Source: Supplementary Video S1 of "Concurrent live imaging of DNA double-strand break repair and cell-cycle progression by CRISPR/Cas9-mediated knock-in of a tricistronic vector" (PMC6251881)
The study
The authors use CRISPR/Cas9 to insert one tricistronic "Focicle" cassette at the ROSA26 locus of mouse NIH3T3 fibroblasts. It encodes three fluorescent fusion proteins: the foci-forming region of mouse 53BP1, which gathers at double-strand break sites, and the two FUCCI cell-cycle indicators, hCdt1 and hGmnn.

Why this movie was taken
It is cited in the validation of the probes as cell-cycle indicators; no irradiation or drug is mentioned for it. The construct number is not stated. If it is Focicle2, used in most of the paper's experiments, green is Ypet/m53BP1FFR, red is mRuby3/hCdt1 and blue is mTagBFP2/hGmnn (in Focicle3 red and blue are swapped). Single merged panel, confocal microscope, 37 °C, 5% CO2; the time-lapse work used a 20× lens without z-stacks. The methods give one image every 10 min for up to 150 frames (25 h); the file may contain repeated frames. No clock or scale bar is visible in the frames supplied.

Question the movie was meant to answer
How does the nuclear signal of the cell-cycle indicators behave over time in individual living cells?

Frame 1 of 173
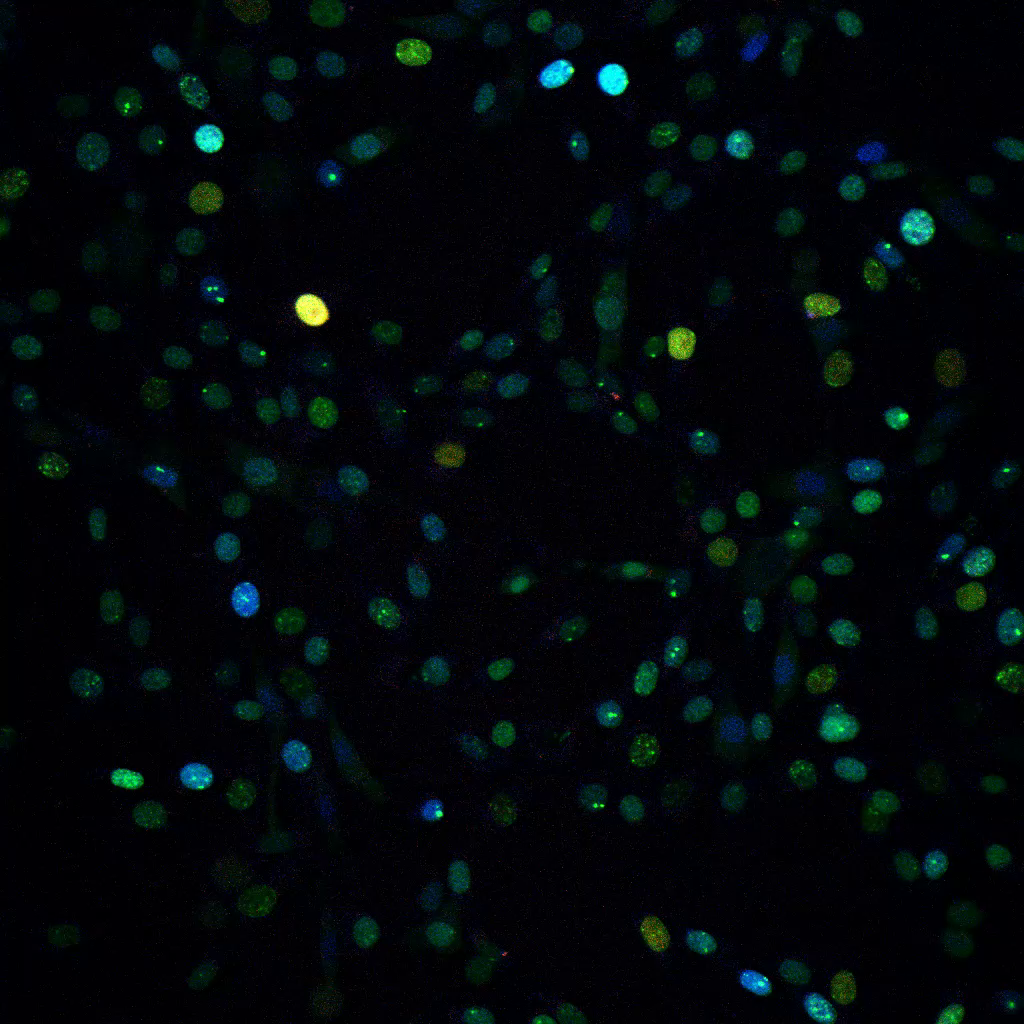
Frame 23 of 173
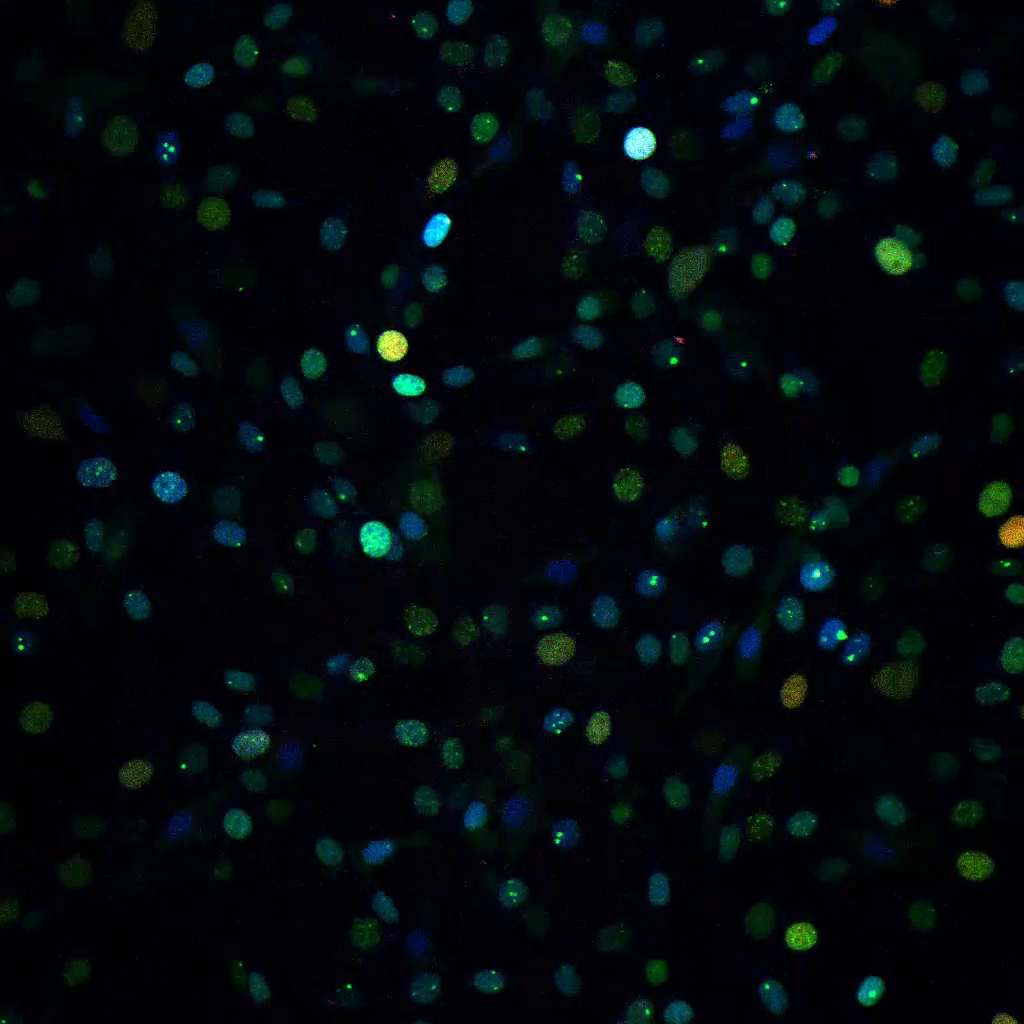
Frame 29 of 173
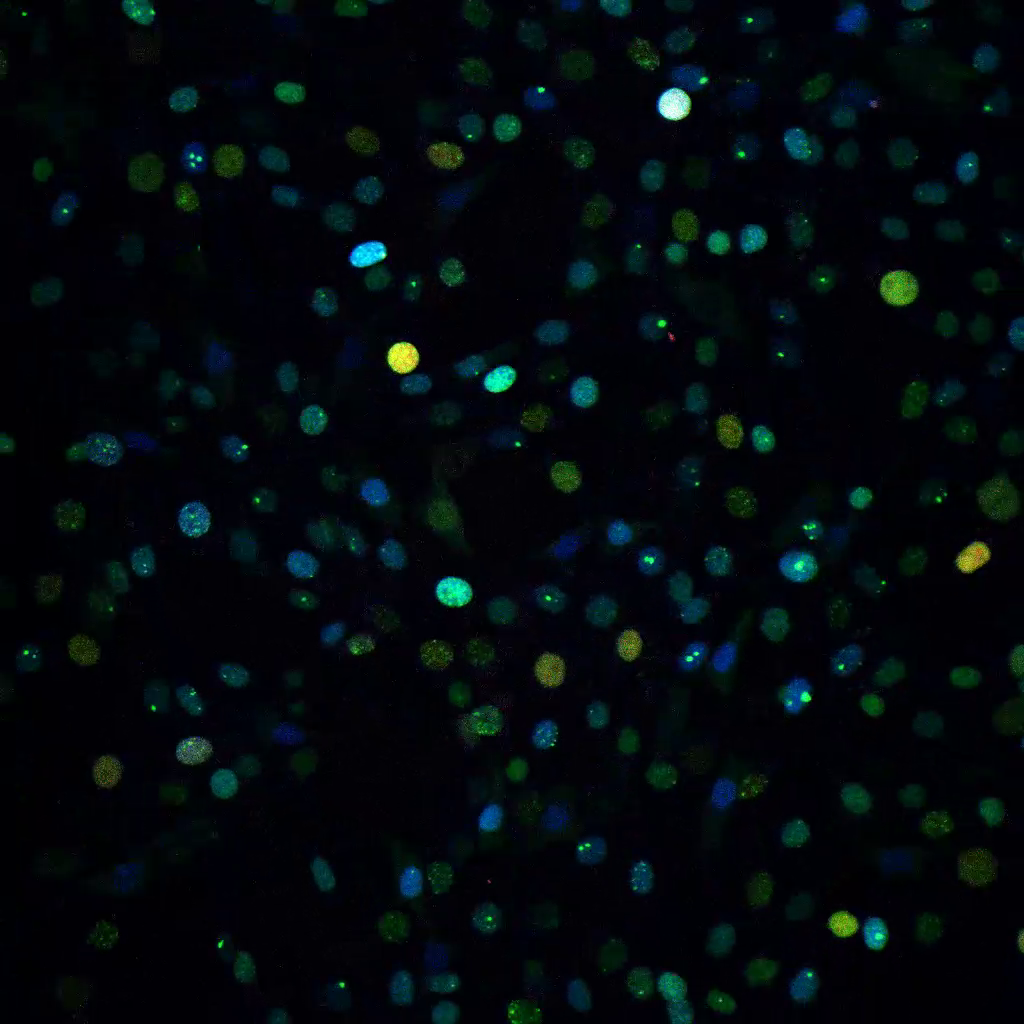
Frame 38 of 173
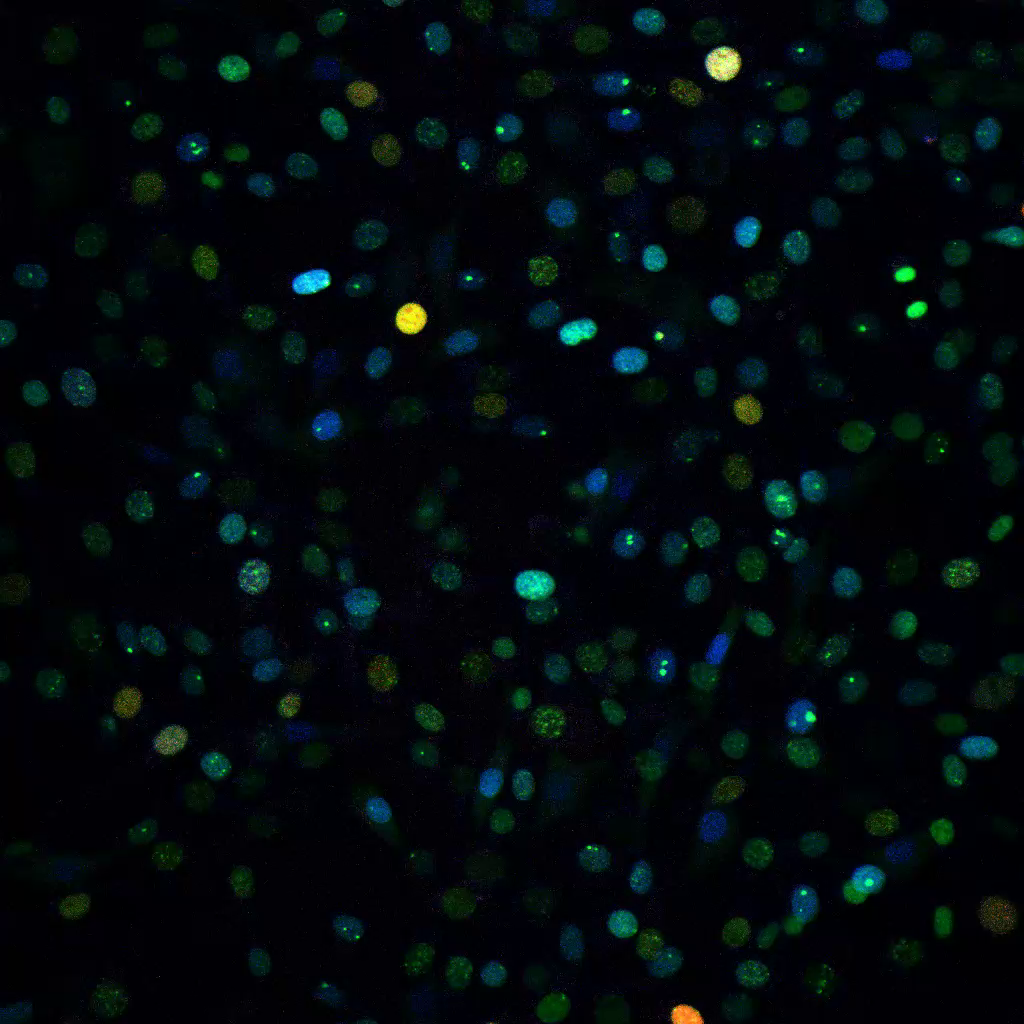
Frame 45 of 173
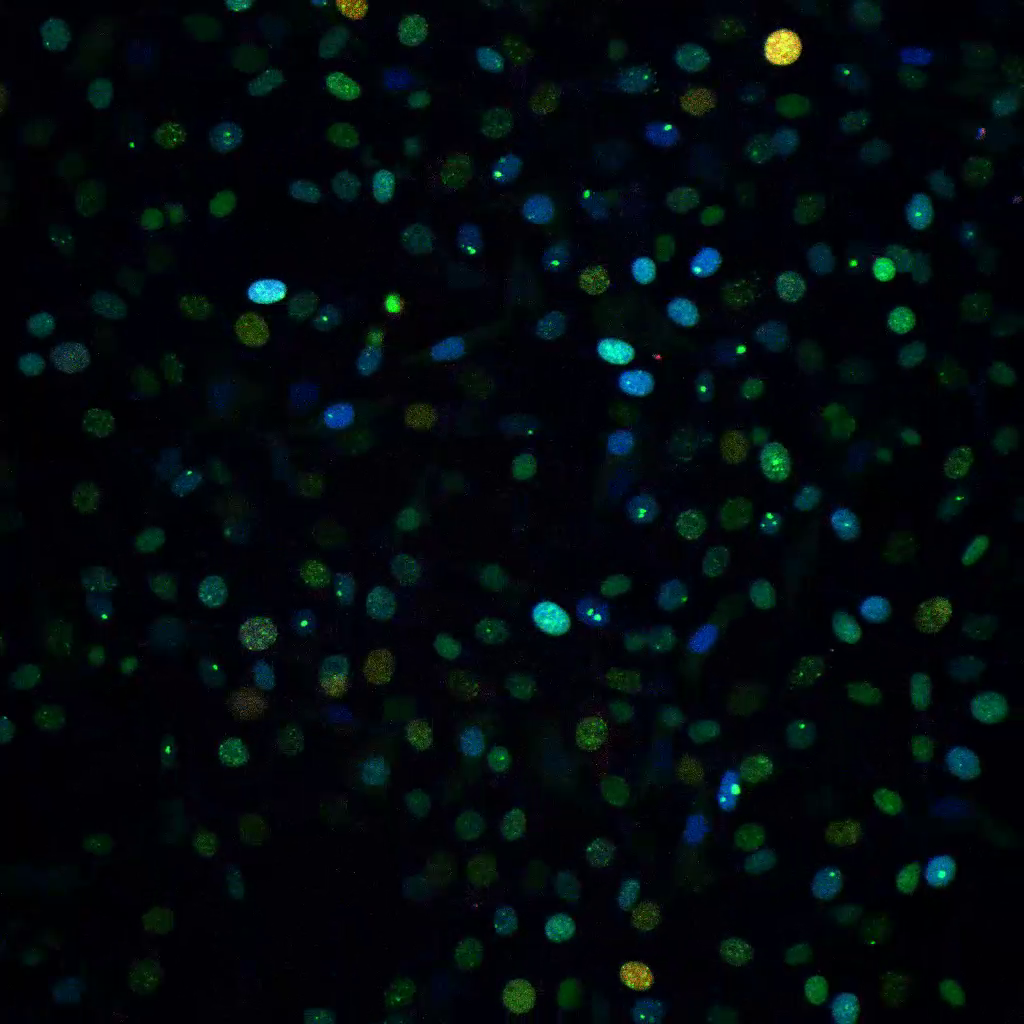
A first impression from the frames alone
Two likely sisters fall out of step, and the later one carries a persistent 53BP1 focus at its nuclear pole. Seen: at the start, two adjacent nuclei match in brightness and indicator balance. One exchanges Cdt1 for Geminin around frames 15-40 and divides near frames 68-69. The other stays Cdt1-rich until about frames 45-60 and divides at about frames 89-94, some 3 h later at the nominal interval. While it lags (about frames 20-40), a bright 53BP1 cap or focus sits at one end of its nucleus; its partner looks smooth or only finely textured. The notes stress that sisters keep similar schedules, so this pair would be an exception. Known: 53BP1 bodies in G1 can mark inherited replication damage, and in other cells such damage can prolong G1 through p53/p21. Inference: unequal inheritance of a lesion may have delayed S-phase entry in one sister. They were born before the movie, so sisterhood is a guess.

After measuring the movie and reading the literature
Out-of-step neighbour cells; damage-spot link not shown
One pair of very bright neighbouring cells starts DNA replication about four and a half hours apart and divides about three hours apart, and the slower one has the stronger DNA-damage spot, but they cannot be shown to be sisters and nothing in the movie shows that the spot caused the delay.

What cannot be tested comes first: the two cells were born before the movie, the faster one is over-exposed in green, there are no z-stacks, and nothing was perturbed. The claim that inherited damage delayed one sister rests on one pair whose kinship is unknown.

The timing is real for that pair. After removing the duplicate that recurs every sixth frame, the right-hand cell (A) gains geminin from file frame 10 and the left-hand cell (B) from frame 42, a lag of 4.3-4.8 h at every threshold. Nuclear envelope breakdown follows at frames 66 and 89-90, 3.2-3.3 h apart. B has a bright 53BP1 patch at one pole from frame 1, which blends into speckle at about frames 44-52 as geminin rises.

The contrast with A is weaker than it looked. In green, 57-98% of A's core pixels are near the ceiling in frames 1-36, and a focus like B's added to A does not change the measurement. A faint red signal also marks B's focus and offers a second look. In frames 1-3 it shows a spot at A's edge too, about half as strong as B's. This went partly against my first reading: B's focus does seem the stronger, and saturation is not the whole explanation. What produces the red at foci is unknown.

Sisterhood is a guess. The two are the brightest green-plus-blue nuclei of 183 and unusually close (0.8% of pairs), which favours it. They then drift from 57 to 513 px apart, and would have been born many hours earlier.

Two pairs were born in the movie. Their geminin onsets differ by 0-20 min and 1.2-1.8 h, so 4.5 h would be large for sisters, though two pairs are no distribution. In one of them, one sister has the more conspicuous 53BP1 body, yet the two start ten minutes apart; its partner is partly clipped and their red values tie once, so this is a modest counterexample. A rough count over 351 tracks gives no sign that spotted G1 nuclei enter S later; the trend is opposite but confounded by brightness.

The source paper's four figures show populations, not sisters. The idea is established: in human RPE1 cells 41 of 142 divisions gave a focus in one sister only, and focus-bearing cells had a longer G1.

Shown: the lag, B's focus, A's saturation and weaker spot. Inferred: ordinary G1 variation. The causal reading is not supported here, and would not be new if true.

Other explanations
1) First reader's reading: sisters, unequal lesion inheritance, delayed S entry in B. Probability about 0.17. For: stronger focus in the slower cell, present before and fading at S entry, known biology; a round Cdt1-high nucleus keeps a bright focus from about frame 70 to 160 without clear hGmnn. Against: sisterhood unseen, n = 1 pair, A has a spot too, P1 counterexample, no population support.

2) Not sisters. Probability about 0.4, overlapping with the best explanation. For: 57 px apart at frame 1, 177 by frame 15, 513 by frame 40. G1 in verified sisters lasted about 10-14 h, so A would have been born roughly 8-13 h before the movie; P1 sisters were 231-352 px apart in G1, but P2 only 86-128 px. Against: they are the two brightest green-plus-blue nuclei of 183, and only 0.8% of pairs lie within 57 px, post hoc.

3) The polar patch is a bleb, heterochromatin or an overlapping object, not damage. Probability about 0.15. It keeps its pole for hours, against a passing overlap; without z-stacks or a second marker the rest is open.

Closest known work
PMC5364389 (Nat Commun 2017; opened, passages read) is nearest. RPE1 cells with 53BP1 and PCNA reporters: only one sister had a focus in 41 of 142 mitoses (29%); focus-bearing G1 cells had longer G1; in 48/59 (81%) foci began shrinking before S; sister G1 lengths correlated at R=0.53. Same: a focus-bearing cell with a later S entry. Differs: human cells, verified sisters, many cells, p21 measured. Left as new: nothing beyond one unverified mouse NIH3T3 pair.

PMC7736809 (review, opened, passages): inherited 53BP1-bound damage lengthens G0/G1; cites Xing et al. 2020 (not opened), where one daughter receives most damage after replication stress, and other studies where sisters agree. PMC5751214 (review, opened, passages): 53BP1 bodies are G1/G0-restricted and often symmetrical in sisters. PMC5815429, 'Inherited DNA lesions determine G1 duration in the next cell cycle': could not be opened. PMC6251881: source paper, opened.

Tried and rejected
My first draft said nobody could tell whether A carried a spot. The red-signal test shows that was too strong, and it is withdrawn. Repeated frames removed before timing. The first tracker lost B; a second held it to division, and its entries after frame 92 are unrelated cells. Drift estimation found almost none. The hazard test is kept only as weak evidence. Tracks of P1b at frame 6 and P2b before frame 50 are wrong and unused. A's daughters were viewed, not timed: one sits at the frame edge. Video S2 unsuitable as a replicate.

